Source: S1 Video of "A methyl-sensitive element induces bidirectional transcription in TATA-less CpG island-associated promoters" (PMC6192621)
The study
The authors examine a ten-base-pair DNA motif, TCTCGCGAGA (the "CGCG element"), found in CpG island promoters that lack a TATA box, and test with reporter constructs whether and how it affects transcription.

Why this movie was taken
It follows a fluorescent reporter in individual live cells. The plasmid, pmCGFP, has no promoter of its own and carries eGFP (green) and mCherry (red) genes pointing in opposite directions, with the test insert between them; each colour reports expression in one direction. Constructs with none, one or three tandem copies of the motif are compared. The cells are human HEK293T according to the text (the caption says only "live cells"). For each construct the top panel overlays the signals and the lower panels show GFP or mCherry alone. Widefield fluorescence, one image every 30 min, 1 s exposure, for 24 h starting immediately after transfection. The file opens and closes with text cards, and many frames are repeats. The scale in this file is not stated.

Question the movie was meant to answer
Does either reporter become visible with each construct, when, and how do the two colours compare in individual cells?

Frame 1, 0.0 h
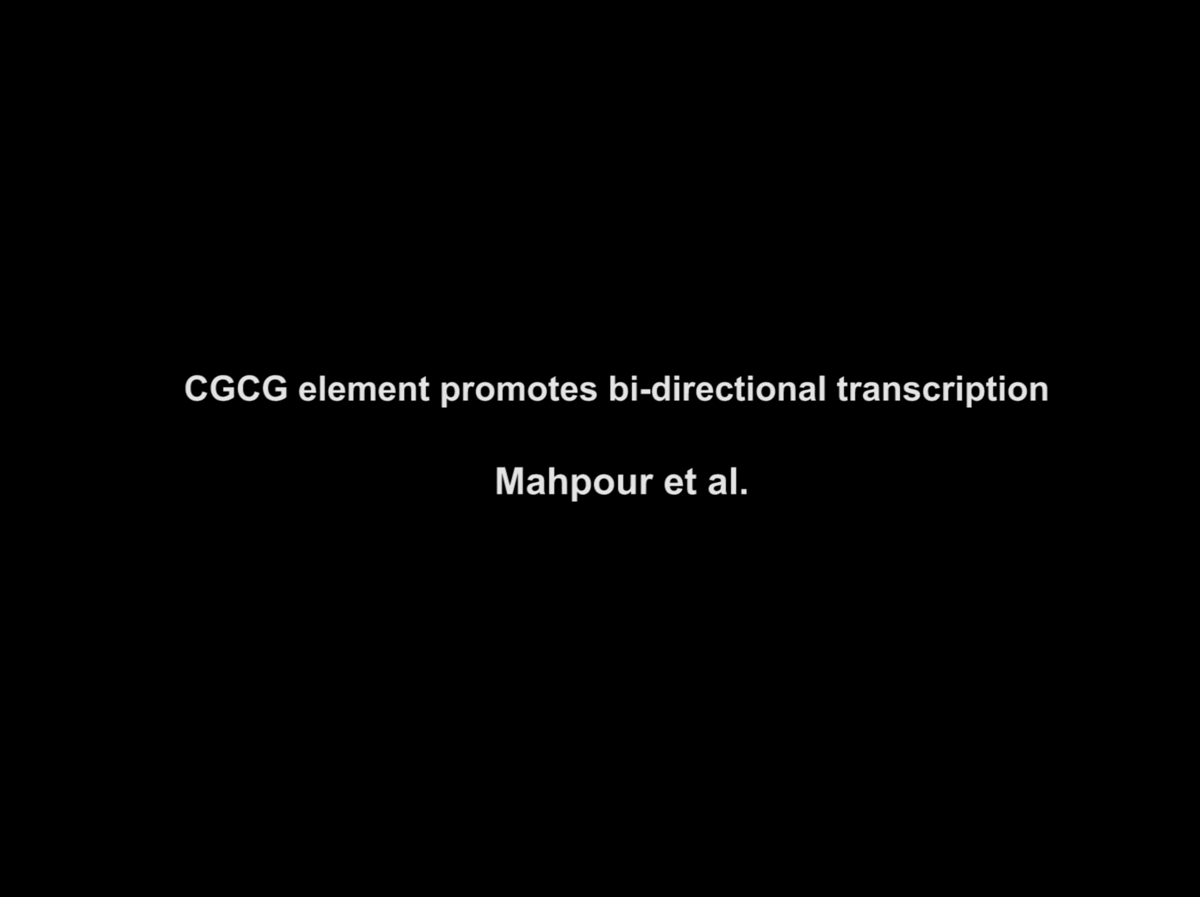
The system is a human HEK293T cell reading a plasmid it has just been given. To glow, a cell must take up pmCGFP and get it into the nucleus, often helped by nuclear envelope breakdown at mitosis. RNA polymerase II must then start transcription near the insert, and the cell must translate the mRNA and let the fluorophore mature. Fluorescence therefore lags transcription, probably by hours after transfection, and since both proteins are stable it reports accumulated output, not the momentary rate.

The plasmid has no promoter, so the insert must recruit the transcription machinery. TCTCGCGAGA is palindromic, reading the same on both strands, so the motif itself specifies no direction; in later work, the protein BANP was found to bind it and activate CpG island promoters. eGFP and mCherry report transcription running in opposite directions. Comparing zero, one and three copies asks whether the motif suffices to start transcription, whether copy number matters, and whether single cells make both reporters. Plasmid dose will vary between cells, and raw brightness cannot be compared directly between two different fluorophores.

No cells are shown yet: this is a title card, so the state of the reporters is unknown. Its statement of bidirectional transcription is the authors' conclusion, still to be tested against the cells.

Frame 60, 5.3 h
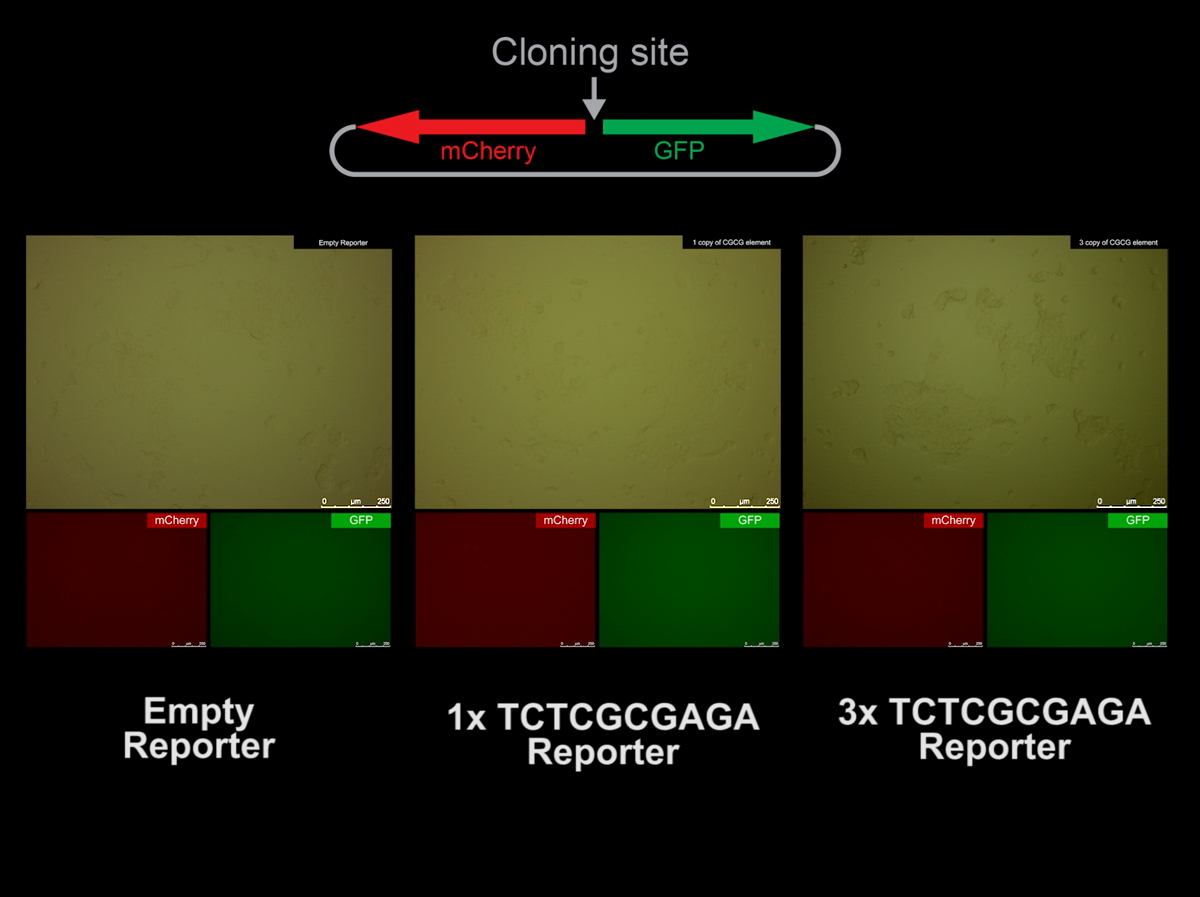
The cells are alive to the experiment but still dark: with zero, one or three motif copies, no cell stands out in either the mCherry or the GFP panel. The faint, smooth glow in those panels also covers cell-free areas, so it is background (medium, optics or camera), not reporter protein. Cell clumps show very faintly in mCherry in all three fields, the empty reporter included, so that too is background or autofluorescence.

Darkness now does not mean the motif is inactive. This is the first image of the cells, so it probably belongs to the start of imaging, soon after transfection, rather than to 5.3 h; the title card alone fills the time before it. Most cells have probably still to deliver plasmid to the nucleus, transcribe it, and let eGFP and mCherry fold and oxidise.

In every field the cells lie in thin attached sheets with smaller clumps and single round cells between them. The sheets have higher contrast with three copies, and cell cover differs between fields, so counts of glowing cells will need that caveat.

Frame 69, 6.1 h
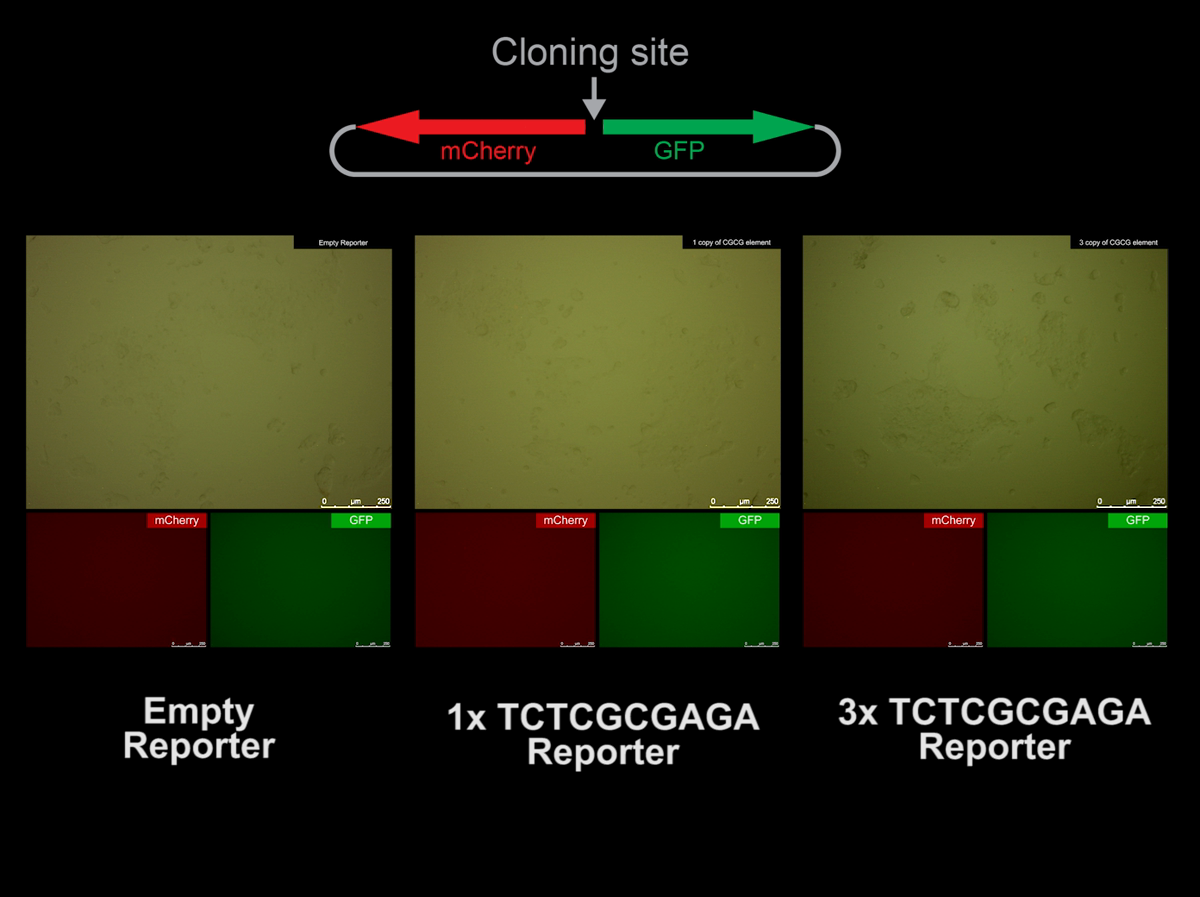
The reporters remain silent to the eye: with zero, one or three motif copies, no cell rises above the diffuse background in either the mCherry or the GFP panel. This short interval adds no evidence for or against motif activity, or for one direction preceding the other.

The cells themselves are active. In the three-copy field, an elongated cell group becomes more compact and rounded, mainly late in the interval, and the outlines of neighbouring patches shift while the broad central patch stays in place. By the panels' scale bar, these conspicuous bodies are tens of micrometres or more across, so they are probably clusters rather than single HEK293T cells. Actomyosin contraction and cell-cell adhesion probably drive the reshaping, as HEK293T cells attach weakly and readily clump; stress from transfection could contribute. The rounding alone does not show mitosis or death, and nothing links it to the motif.

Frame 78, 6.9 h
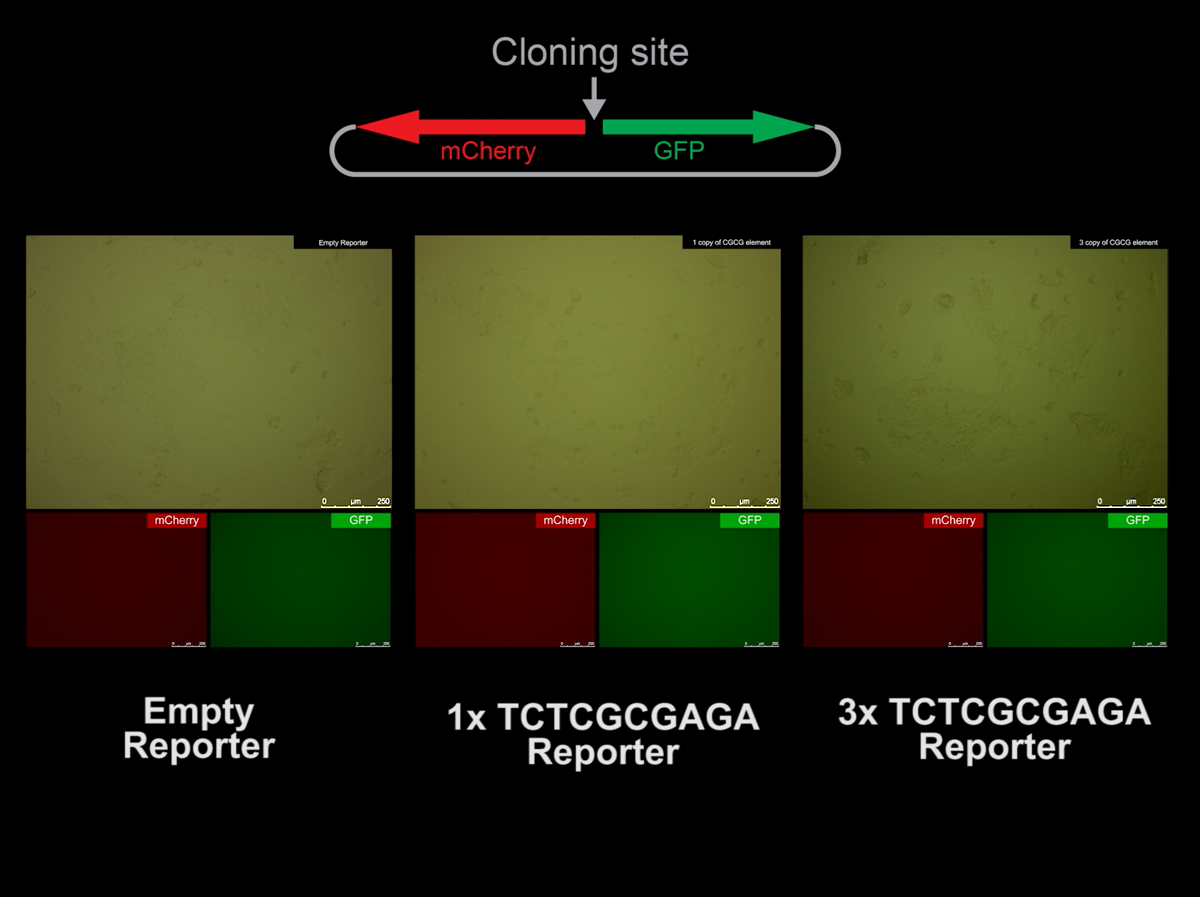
The reporters are still below detection: with zero, one or three motif copies, no cell rises above the diffuse mCherry or GFP background. Transcription may already have begun in some cells, but this interval cannot separate an inactive insert from too little mature protein, nor can it rank the two directions.

The cells continue to remodel their contacts. In the three-copy field, one of two neighbouring rounded bodies persists, while the other keeps its outline at first and then loses it late in the interval. Its cells probably flattened as integrin adhesions and actin-driven protrusions spread them on the dish, which would weaken their contrast; detachment or a shift out of focus is also possible. The lobed group on the other side of the broad patch becomes more angular and drawn out, so shape change here is not simply progressive rounding. Such spreading and contraction are ordinary for weakly attached HEK293T cells, and nothing ties them to the motif.

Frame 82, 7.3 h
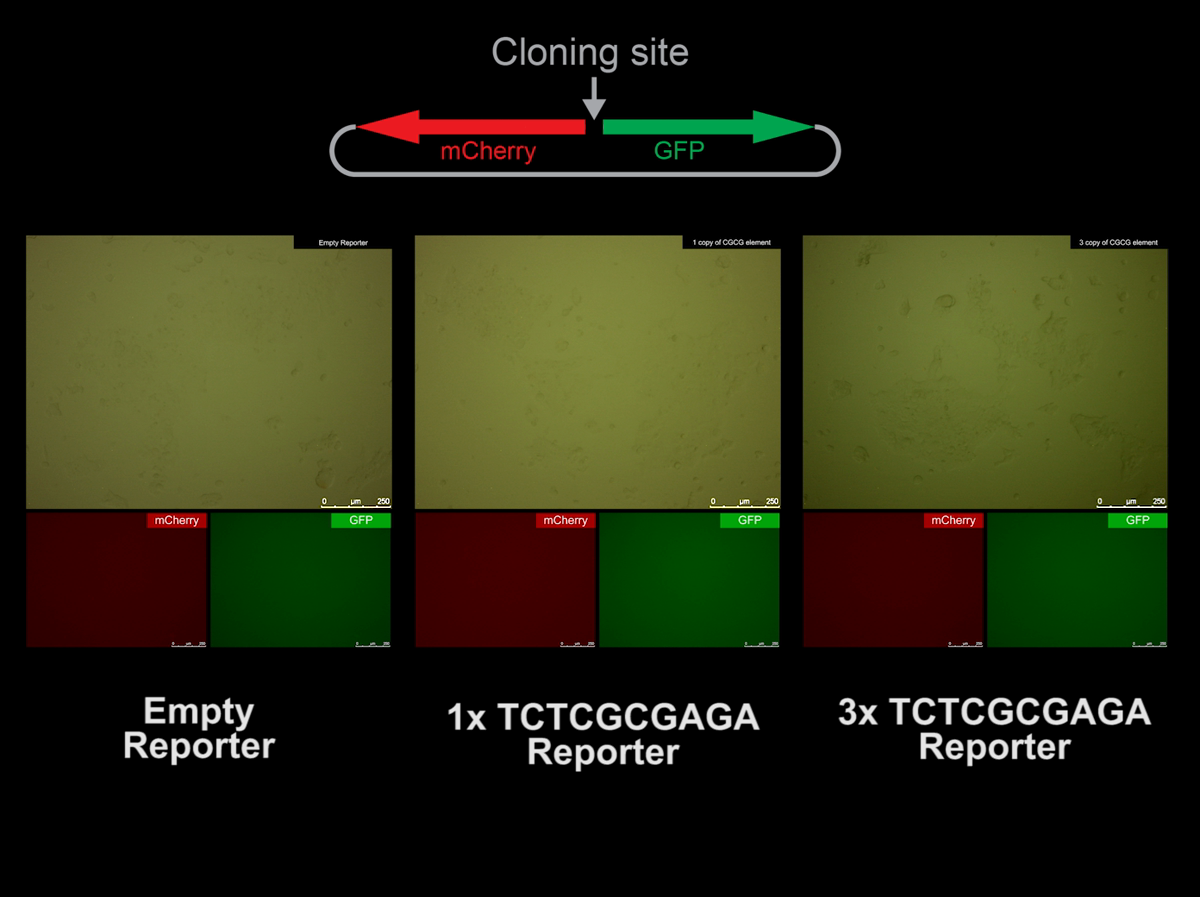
The reporters remain below detection with zero, one or three motif copies: no cell gains signal above the diffuse mCherry or GFP background. With this sensitivity, any transcription already under way has not yielded enough mature protein to see, so the interval still cannot rank the constructs or the two directions.

The cells keep adjusting their contacts, now also in the empty-reporter field. There, an elongated cell group near the scale bar becomes shorter and rounder. At nearly 100 µm long beforehand, it is probably several cells pulled together by cortical actomyosin and cell-cell adhesion, rather than one cell rounding for mitosis. Seeing this without the motif supports the view that such reshaping is ordinary HEK293T behaviour.

The same empty-reporter group carries one dim spot in mCherry with no GFP match. It was already faintly present at its edge in earlier images, so it is probably autofluorescent debris or a dying cell rather than reporter protein, and shows what a false positive looks like here. Outlines soften in all three fields, so a focus change may explain part of the apparent flattening.

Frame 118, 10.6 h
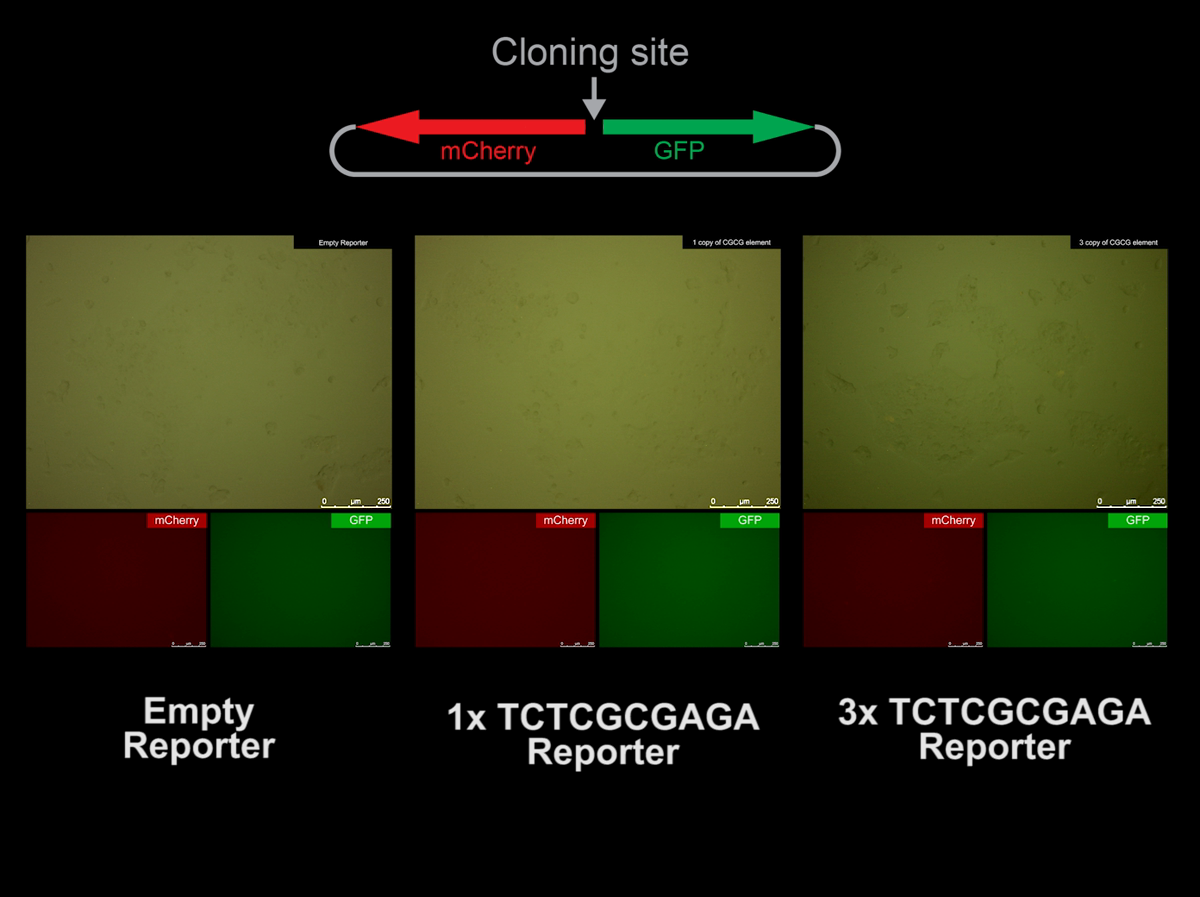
The three-copy cells now make their first detectable reporter protein, in both directions. One cell at the side of the broad central sheet away from the scale bar, and one in the neighbouring sheet, rise out of the background in mCherry. Both have matching GFP points by the end, and both persist over the last images, which argues against noise. Motif-driven transcription has therefore probably let both proteins build up in these cells, perhaps because they received plasmid early or in high dose. The first cell shows in mCherry one image before GFP, too small a lead to rank the directions. It appears 11 images after the first, about 5.5 h into imaging at the stated 30 min per image. Nothing comparable appears with zero or one copy.

Meanwhile, the three-copy sheets spread. The persistent rounded body broadens and flattens into a thin, spread group, and the lobed group lengthens, as cells extend over the dish by actin-driven protrusion. The empty reporter's dim mCherry spot stays steady without a GFP match, consistent with autofluorescence.

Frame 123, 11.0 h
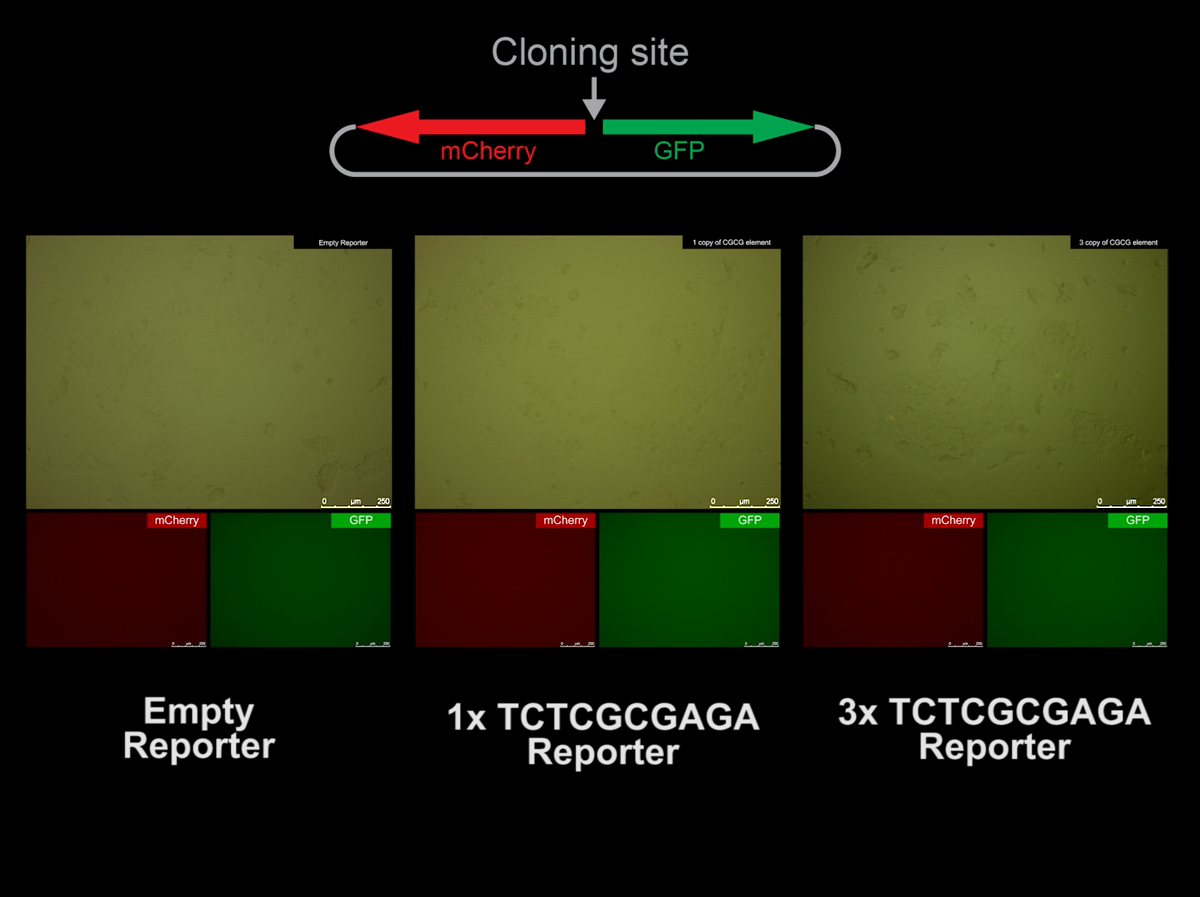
More three-copy cells cross the detection threshold, again with both reporters. The two cells that lit up first persist in place and brighten in mCherry, and two more now stand out, one in the cell group near the scale bar and one isolated near the field's edge. All four have points at matching positions in the mCherry and GFP panels. Persistence, brightening and paired signals favour accumulating reporter protein over debris, and suggest that the insert is transcribed in both directions within single cells. Fainter glow within the central sheet may be further cells nearing threshold.

The few scattered cells probably reflect differences in plasmid dose, time of nuclear entry and protein synthesis, so each cell reaches visibility on its own schedule. No comparable spots appear with zero or one copy, which fits stronger output from tandem motifs, although lower transfection or cell density could also delay detection there. Without single-colour controls, bleed-through between the panels cannot be measured.

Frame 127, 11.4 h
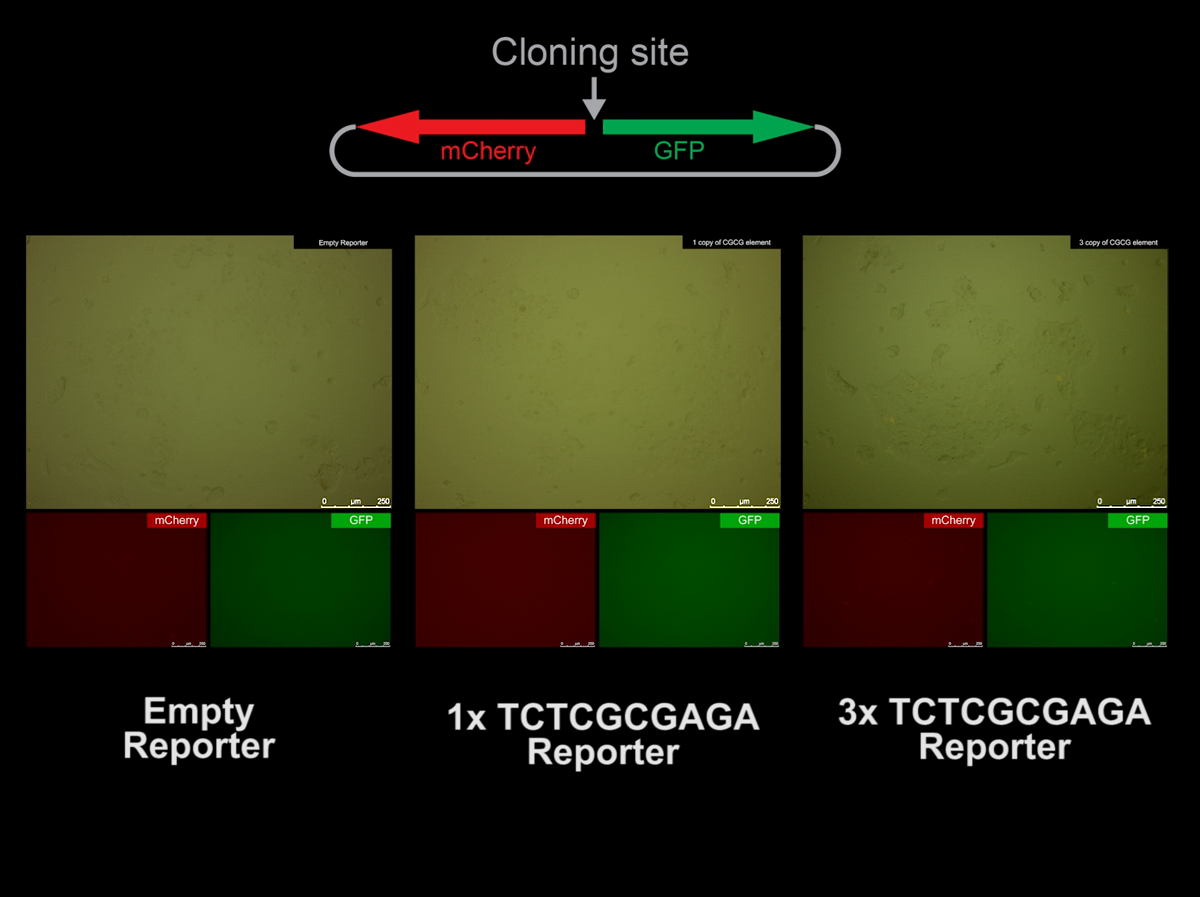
The three-copy cells keep accumulating both reporter proteins. The same four cells hold their places, and those near the scale bar and at the field's edge become more distinct, with matching points in the mCherry and GFP panels. Further faint cells show in the overlay of the broad central sheet but remain at the limit in the single panels. Stable proteins are probably adding up from continuing transcription, with each cell crossing the threshold separately.

The two reporters rise together here: every cell distinct in mCherry is also distinct in GFP, so the interval gives no sign that one direction starts well before the other. Differences in fluorophore brightness, maturation and background prevent a finer ranking.

With zero or one copy, no cell gains signal in either reporter. Empty-reporter cells mostly hold their positions, with ordinary small changes of outline and no detectable reporter output.

